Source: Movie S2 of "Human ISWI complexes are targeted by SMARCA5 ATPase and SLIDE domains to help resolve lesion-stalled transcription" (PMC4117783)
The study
The authors damage a small spot in the nucleus of living cultured human cells with a 266 nm UV-C laser, which makes UV photolesions (CPDs and 6-4PPs) but no strand breaks. They film fluorescently tagged proteins to ask whether and how the chromatin remodelling ATPase SMARCA5 (SNF2H) and its partners take part in the response.

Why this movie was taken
It is part of the basic description of SMARCA5 behaviour in otherwise untreated cells. U2OS cells stably express SMARCA5-GFP (green, showing where the tagged protein is). Single panel, one nucleus mainly in view, Leica SP5 confocal at 37°C. The damage site is not marked in the frames supplied. The first 14 frames are 5.2 s apart, later ones 10 s apart; about 170 s in total. The printed 't' counter appears to restart when the interval changes, so use the clock at top left for elapsed time (about 165 s). Scale bar 2.5 µm.

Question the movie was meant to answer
Does the distribution of SMARCA5-GFP in the nucleus change after local UV-C damage, and if so where and when?

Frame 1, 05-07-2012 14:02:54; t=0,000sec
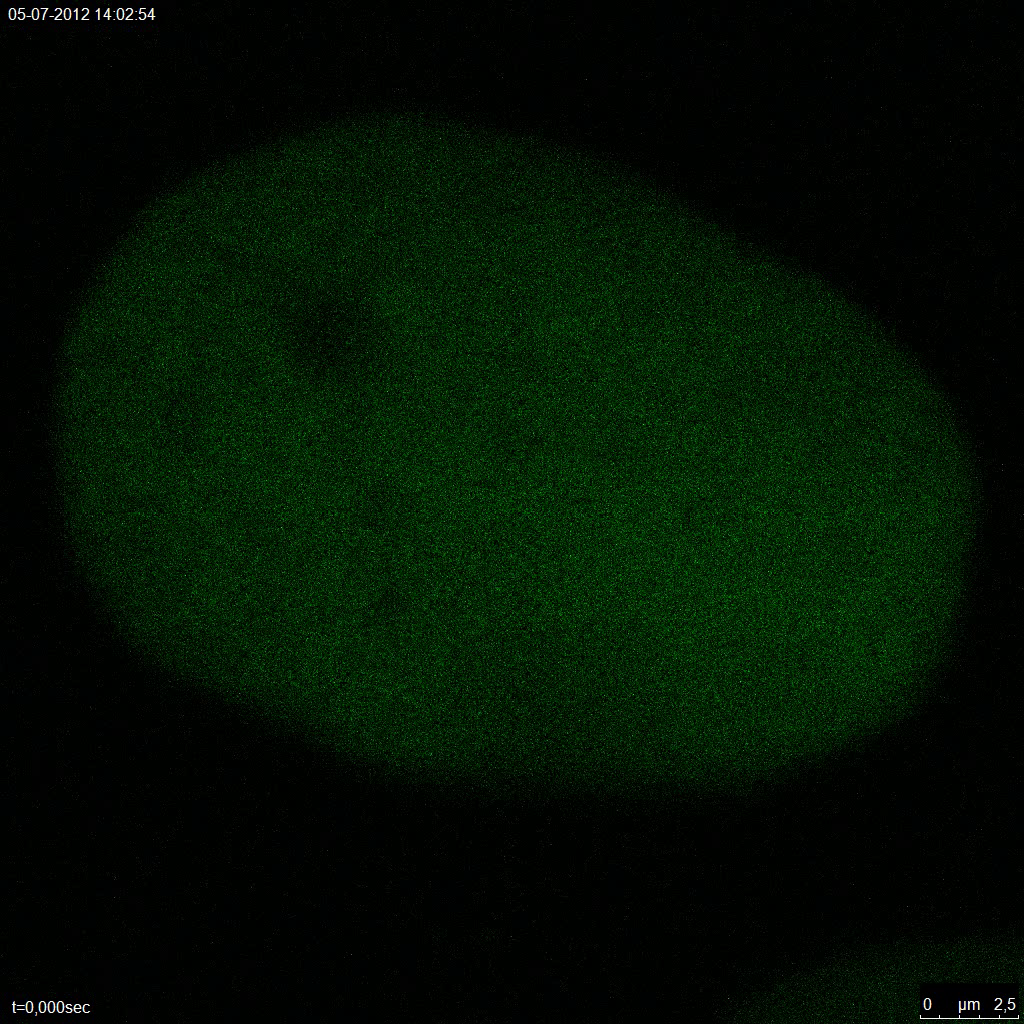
SMARCA5 is the ATPase motor of the ISWI remodellers. Paired with partners such as ACF1, WSTF or RSF1, it uses ATP to slide and space nucleosomes, which sets how easily other proteins reach the DNA. Other work in living cells shows that most ISWI molecules diffuse and bind chromatin only briefly, so this pool continually samples the genome and could be redeployed within seconds. UV-C photolesions distort DNA and can stall RNA polymerase II. Nucleotide excision repair has to find and remove them from DNA wrapped in nucleosomes, a step where a remodeller might help. The experiment asks whether a small patch of such lesions redistributes SMARCA5.

For now, SMARCA5-GFP is spread through the whole nucleoplasm of this interphase nucleus, with no spot or ring of enrichment. The surrounding cytoplasm is almost signal-free, so the protein is held in the nucleus. One rounded region toward one end contains less SMARCA5 and is probably a nucleolus, while the mild, broad gradients may reflect nuclear thickness or focus. The neighbouring nucleus, only partly in view, is dimmer. This looks like an undisturbed baseline, but the frame does not show whether the laser has already fired, and photon noise could hide weak local differences.

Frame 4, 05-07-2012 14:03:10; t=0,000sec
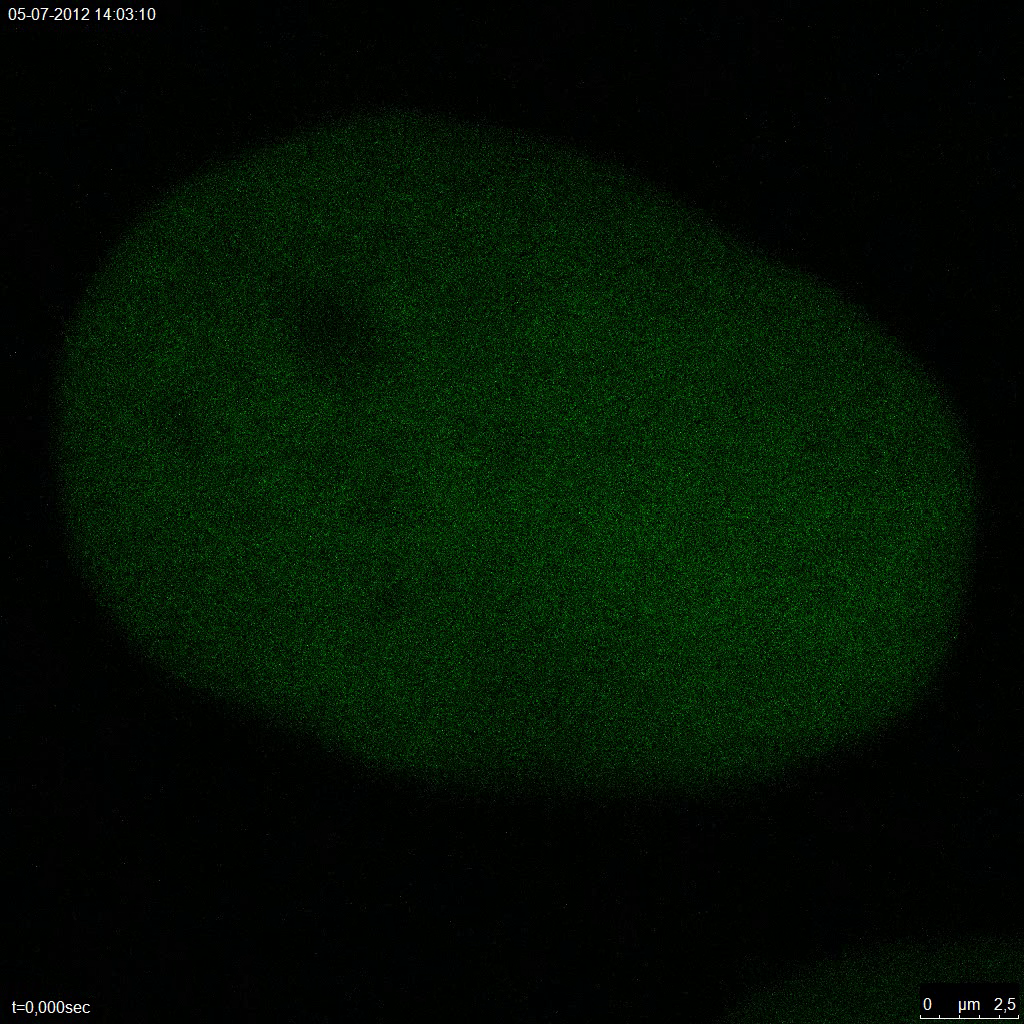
SMARCA5 has not visibly redistributed over these 16 seconds. The protein remains spread through the nucleoplasm and low in the probable nucleolus, with no local enrichment or clearing that stands out from the frame-to-frame noise. Because the ISWI pool is known from other work to be mostly mobile, this even pattern probably reflects a steady state in which individual molecules keep diffusing and briefly binding chromatin while their average distribution holds. It does not mean that the molecules are standing still.

The counter has returned to zero although the spacing is still about 5 seconds, so a new acquisition series probably starts here. A plausible reading is that the earlier frames were the undamaged baseline and that the UV-C was delivered around this restart, but no frame shows the laser firing. If so, any recruitment is still too weak to see in this first image, which is too early to count as a lack of response.

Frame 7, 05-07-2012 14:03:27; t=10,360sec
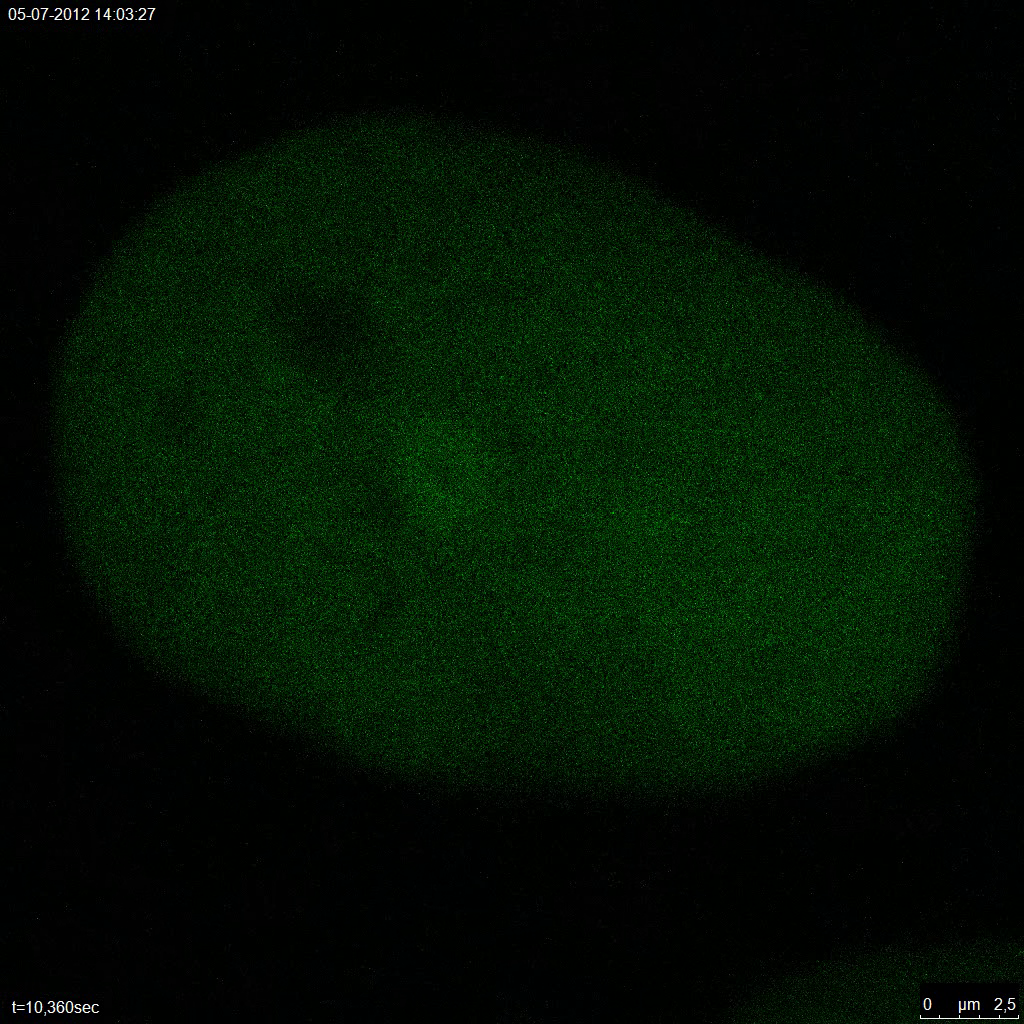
SMARCA5 is now gathering in one patch of chromatin in the nuclear interior near the probable nucleolus. The patch is about 2 µm across at clock 14:03:17, with roughly 20% more protein than before, and about 2.7 µm by 14:03:27, which is the behaviour expected if this is the UV-C-damaged site. The shot probably came around the 14:03:10 image or in the seven seconds after it. In this study's companion movie of the repair factor CSB, a spot is already faint in the image at that same restart.

A rise within seconds is too fast for new protein synthesis. Diffusing SMARCA5 is probably being captured, binding longer or more often where chromatin has changed. The progressive gain argues against a simple flash of UV-induced fluorescence, although local chromatin compaction could contribute. Most SMARCA5 remains spread through the nucleoplasm; the excess is under 1% of the nuclear signal in this optical section. The centre rises first and then stops, while the surround overtakes it by 14:03:27, so a rim may already be forming. The movie cannot yet say whether SMARCA5 recognises lesions directly or follows other factors.

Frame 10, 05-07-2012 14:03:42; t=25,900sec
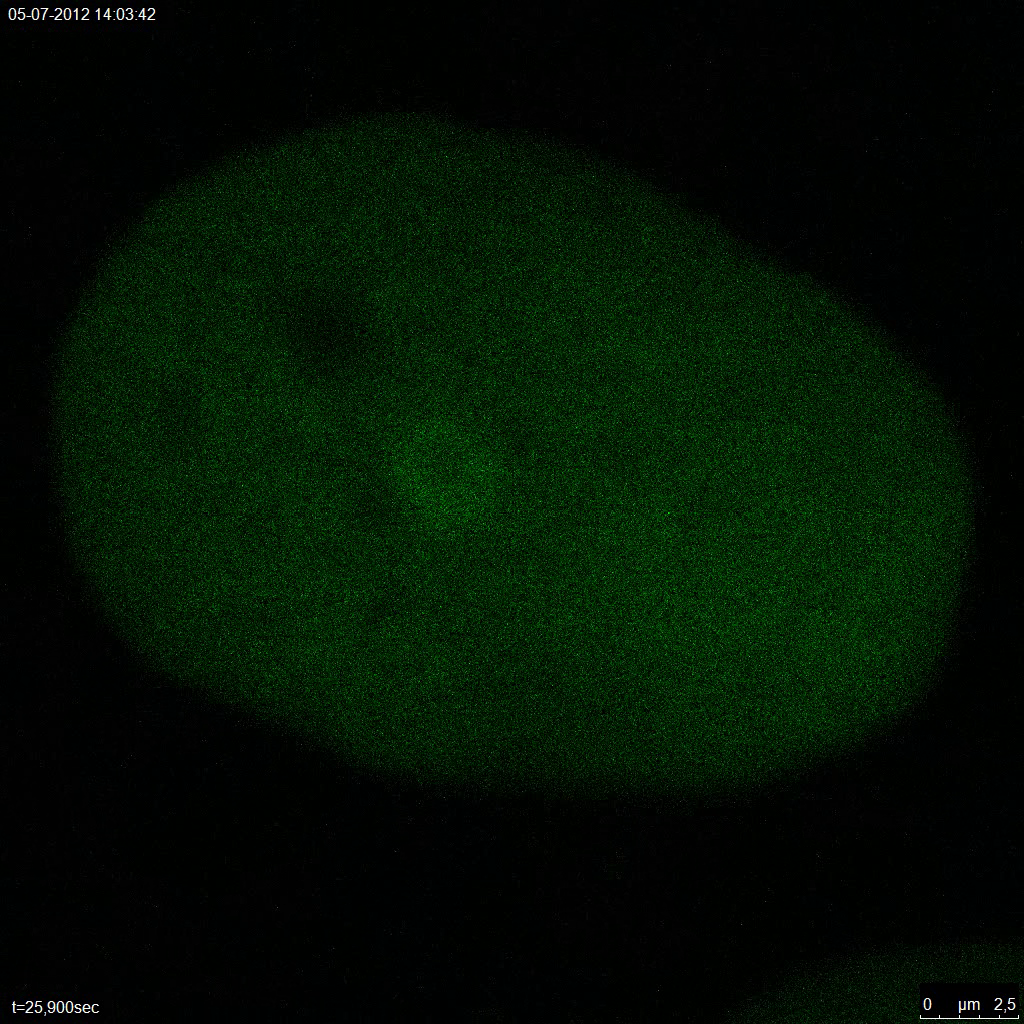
SMARCA5 keeps accumulating at the probable damage site, but nearly all of the gain is in its outer zone. Across these 15 seconds the excess there grows from about 21% to 30% over the pre-damage level, while the centre stays near 15%. The patch holds its place near the probable nucleolus and broadens to about 3 µm. The weaker centre recurs in successive images, so the rim is now well supported although noise still blurs single frames.

Because the ISWI pool is known to be mobile, holding this excess probably means continual exchange, with molecules rebinding there more than elsewhere. The rim could mean that SMARCA5 prefers chromatin around the densest lesions, or that other proteins or altered chromatin in the core limit its binding. UV bleaching of GFP fits poorly, because the core has been above its pre-damage level from the first image in which the patch appears. The rest of the nucleoplasm is not visibly depleted; the recruited excess is still only about 1% of the nuclear signal in this section.

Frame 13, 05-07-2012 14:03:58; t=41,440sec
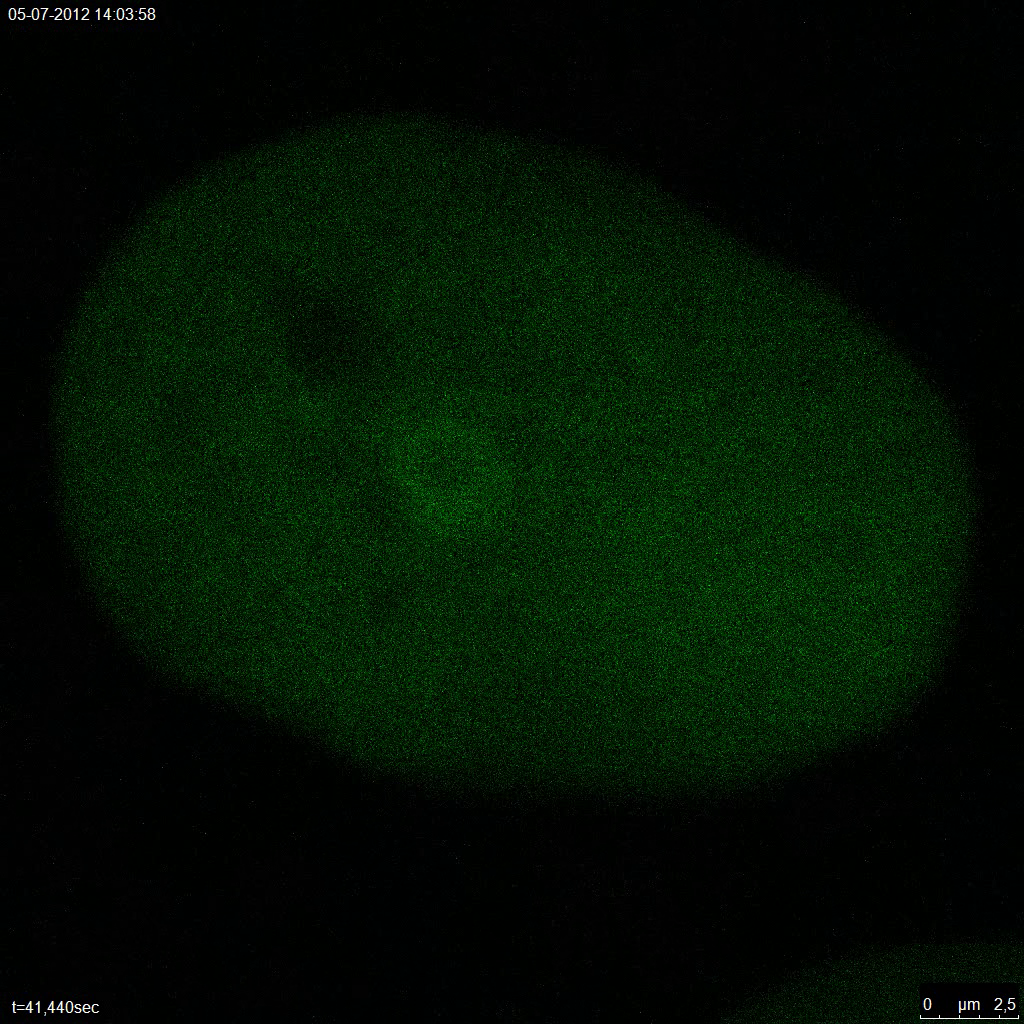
SMARCA5 now clearly favours the outer zone of the damage site over its centre. By clock 14:03:58 the protein forms a recognisable ring, slightly over 3 µm across, with close to 40% more SMARCA5 in the rim than before damage. The core still holds a small excess, about 12 to 14%, little changed since 14:03:42. The ring has therefore sharpened mainly because the rim keeps gaining protein, not because the core has emptied.

About 40 seconds after the probable laser shot, diffusing protein should have refilled a bleached spot, and the core has stayed above its pre-damage level throughout, so GFP bleaching is an unlikely cause. More likely, binding differs across the site: the core may offer few binding places, or other factors may compete for them, while flanking chromatin keeps capturing SMARCA5, perhaps where nucleosomes are being rearranged. In this study's companion movie, CSB stays a compact, centre-filled spot after the same laser treatment, so the hollow centre is not a feature of every protein at such a site. The movie cannot show whether molecules move from core to rim or whether each zone exchanges separately with the nucleoplasm.

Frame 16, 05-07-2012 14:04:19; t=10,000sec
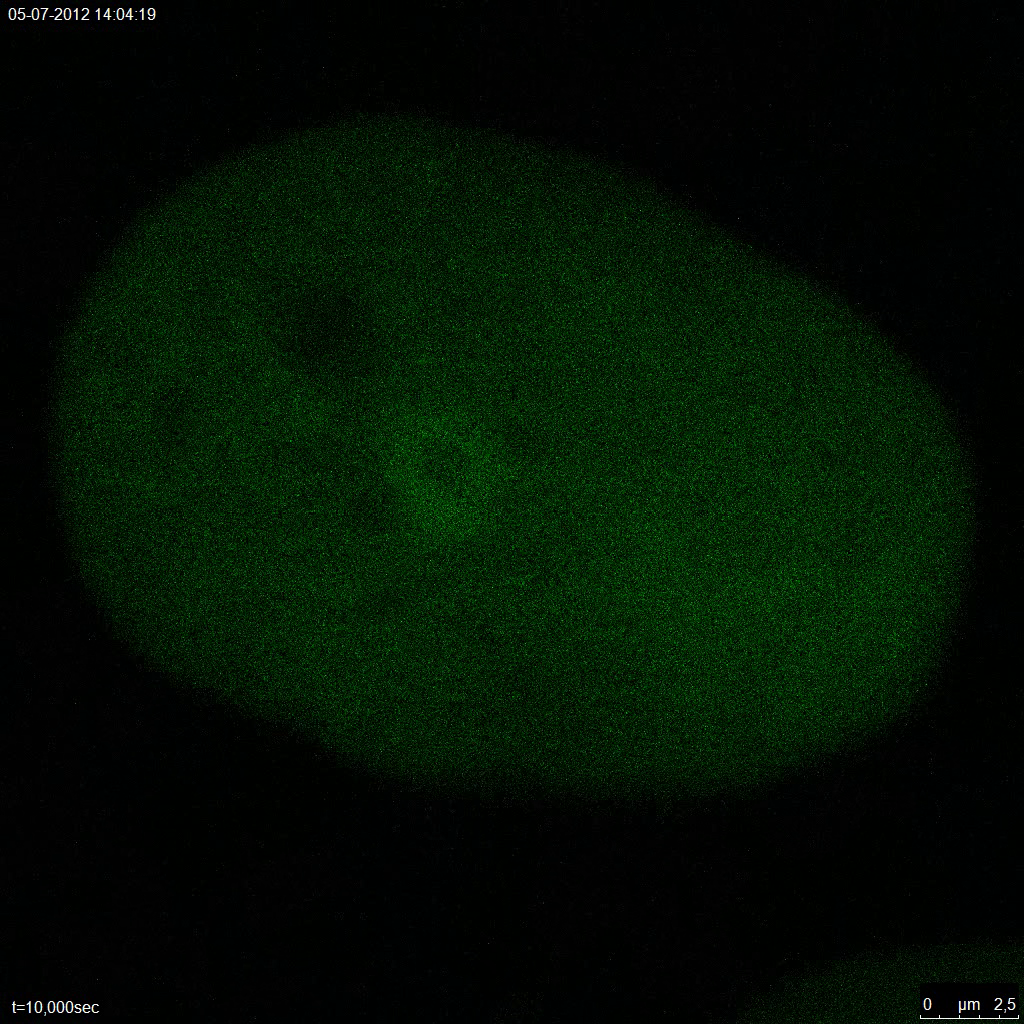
SMARCA5 keeps its ring at the probable damage site, about a minute after the likely laser shot, and the centre is now losing its early excess. The core averages about 8% above its pre-damage level over clock 14:04:03 to 14:04:19, down from about 13 to 15% earlier, while the rim holds at about 40% and widens slightly, from about 3.2 to 3.3 µm across. The core is roughly 1 µm wide. The counter restart at 14:04:09 brings no new burst of recruitment and fits the switch to 10-second spacing, not a second shot.

Capture at the rim was fastest in the first tens of seconds and is now slowing. Completed repair is unlikely to explain the fading core, because in other work on human cells removal of 6-4PPs and CPDs first becomes detectable after about half an hour to an hour, and CPD removal takes up to a day (PMC5520108). The lesions are therefore probably still there while SMARCA5 binding in the core weakens. Altered nucleosomes or competing repair or transcription-related factors could cause this, but only SMARCA5 is labelled here.

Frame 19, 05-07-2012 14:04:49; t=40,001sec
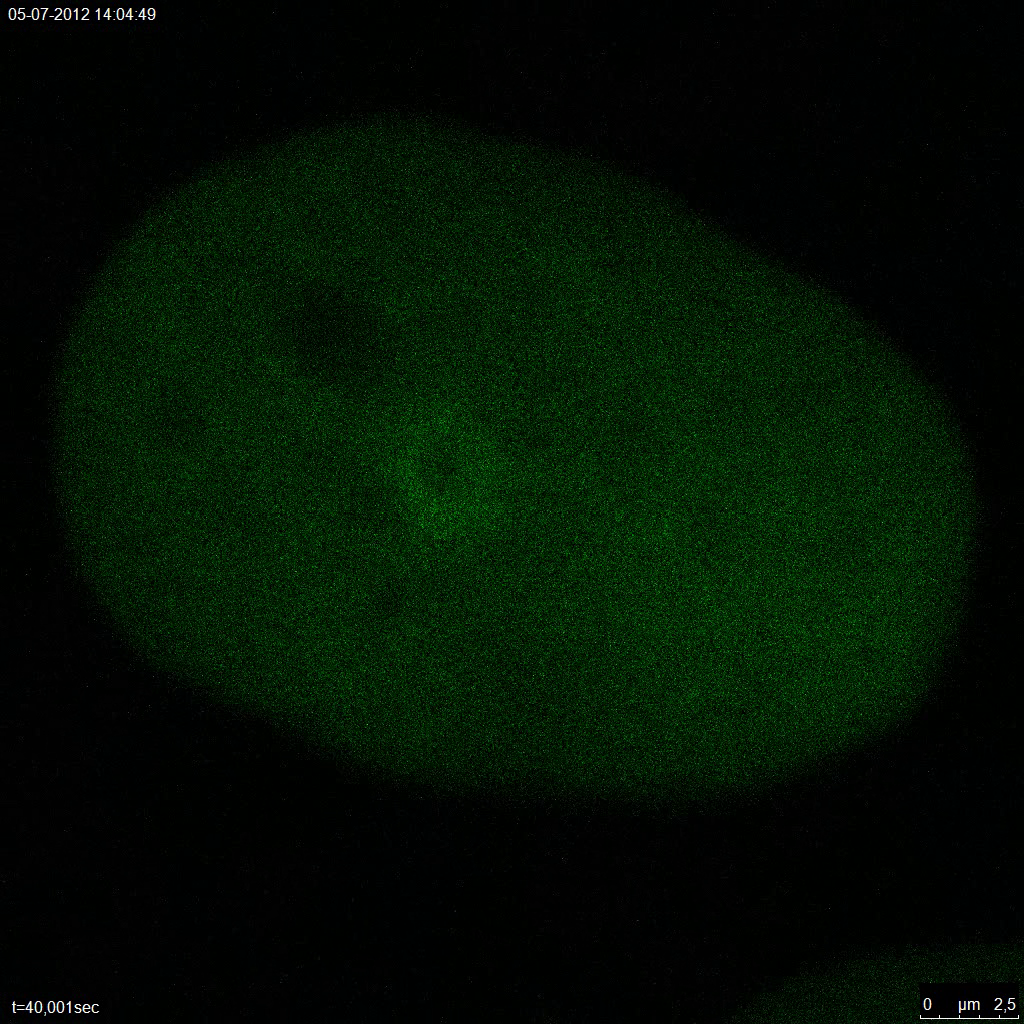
SMARCA5 continues to build up slowly around the site during these 30 seconds, to about 90 seconds after the probable laser shot. The rim gains a little, from about 40% to 45% above its pre-damage level, and chromatin just outside it, 1.7 to 2.1 µm from the centre, rises from about 11% to 16%. The ring is now close to 3.5 µm across. The core, roughly 1 µm wide, has drifted down to within about 5% of its pre-damage level, which is near the noise.

This looks less like a travelling wave, because the rim does not leave a cleared zone moving outward, than like a difference in binding between core and flank that is still creeping outward. It is probably sustained by continual exchange with the nucleoplasmic pool. The outward creep could reflect damaged chromatin expanding, as photoactivated histone H2A does within a minute of 266 nm UV-C in other work (PMC9376112), or a chromatin mark spreading into the flank. The core was enriched first and then lost its excess, which simple GFP bleaching would not produce. Core molecules may simply leave while others bind at the rim; tracking a photoactivated or bleached subset would be needed to tell.

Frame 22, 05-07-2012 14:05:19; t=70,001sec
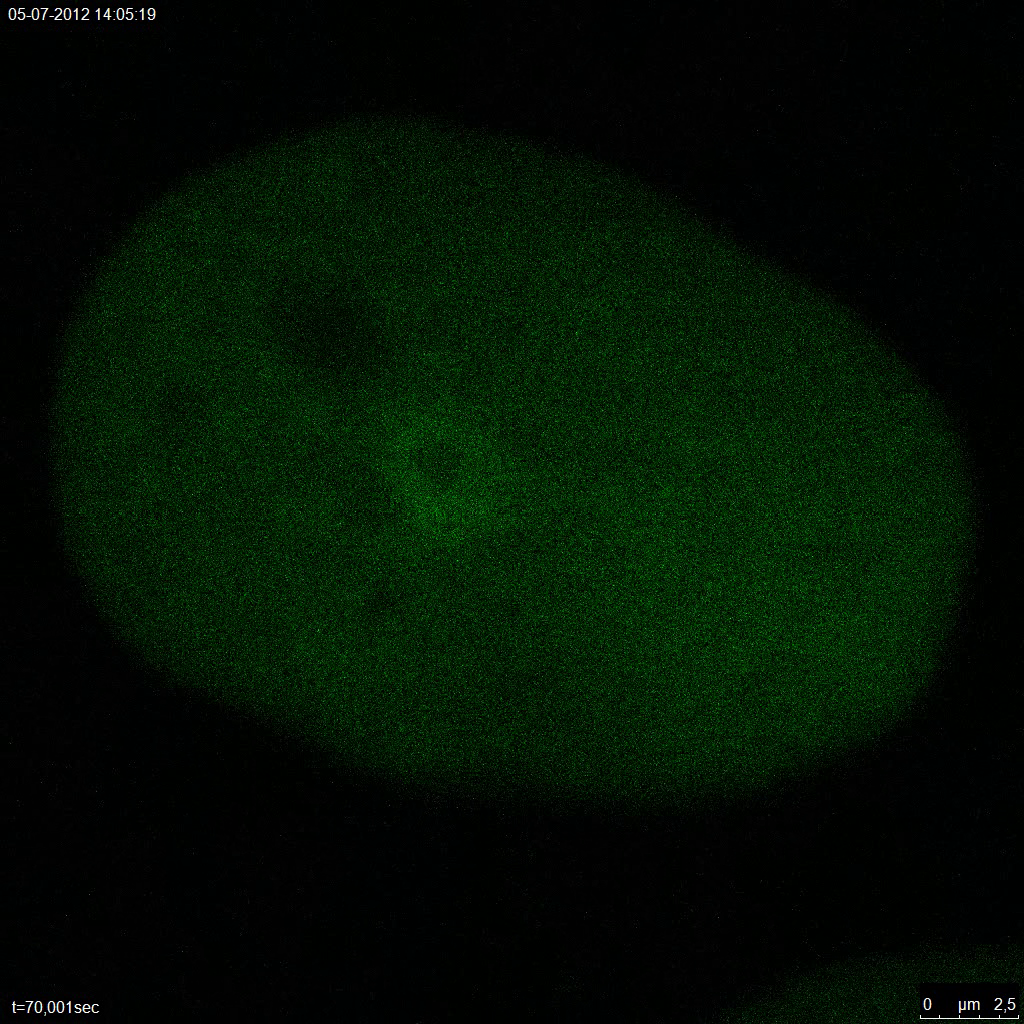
SMARCA5 keeps its ring-shaped binding pattern about two minutes after the probable laser shot, and the build-up has now levelled off. The rim stays about 45% above its pre-damage level, the ring stays about 3.5 µm across, and the total excess no longer rises. The core remains roughly 1 µm wide and holds no excess that can be told from noise. Allowing for the gradient already present in this nucleus, the rim is about equally rich on all sides.

The persistent rim suggests that whatever retains SMARCA5 there, perhaps altered nucleosomes or stalled transcription, has not been resolved. A brief signal at the time of damage would have to leave a lasting mark to explain it. In other work with a 266 nm UV-C laser, PARP1 arrives within seconds and declines over the first several minutes, and the PARP-dependent remodeller ALC1 is recruited with similar kinetics (PMC9376112). No such decline is evident here, but the movie is too short to rule it out.

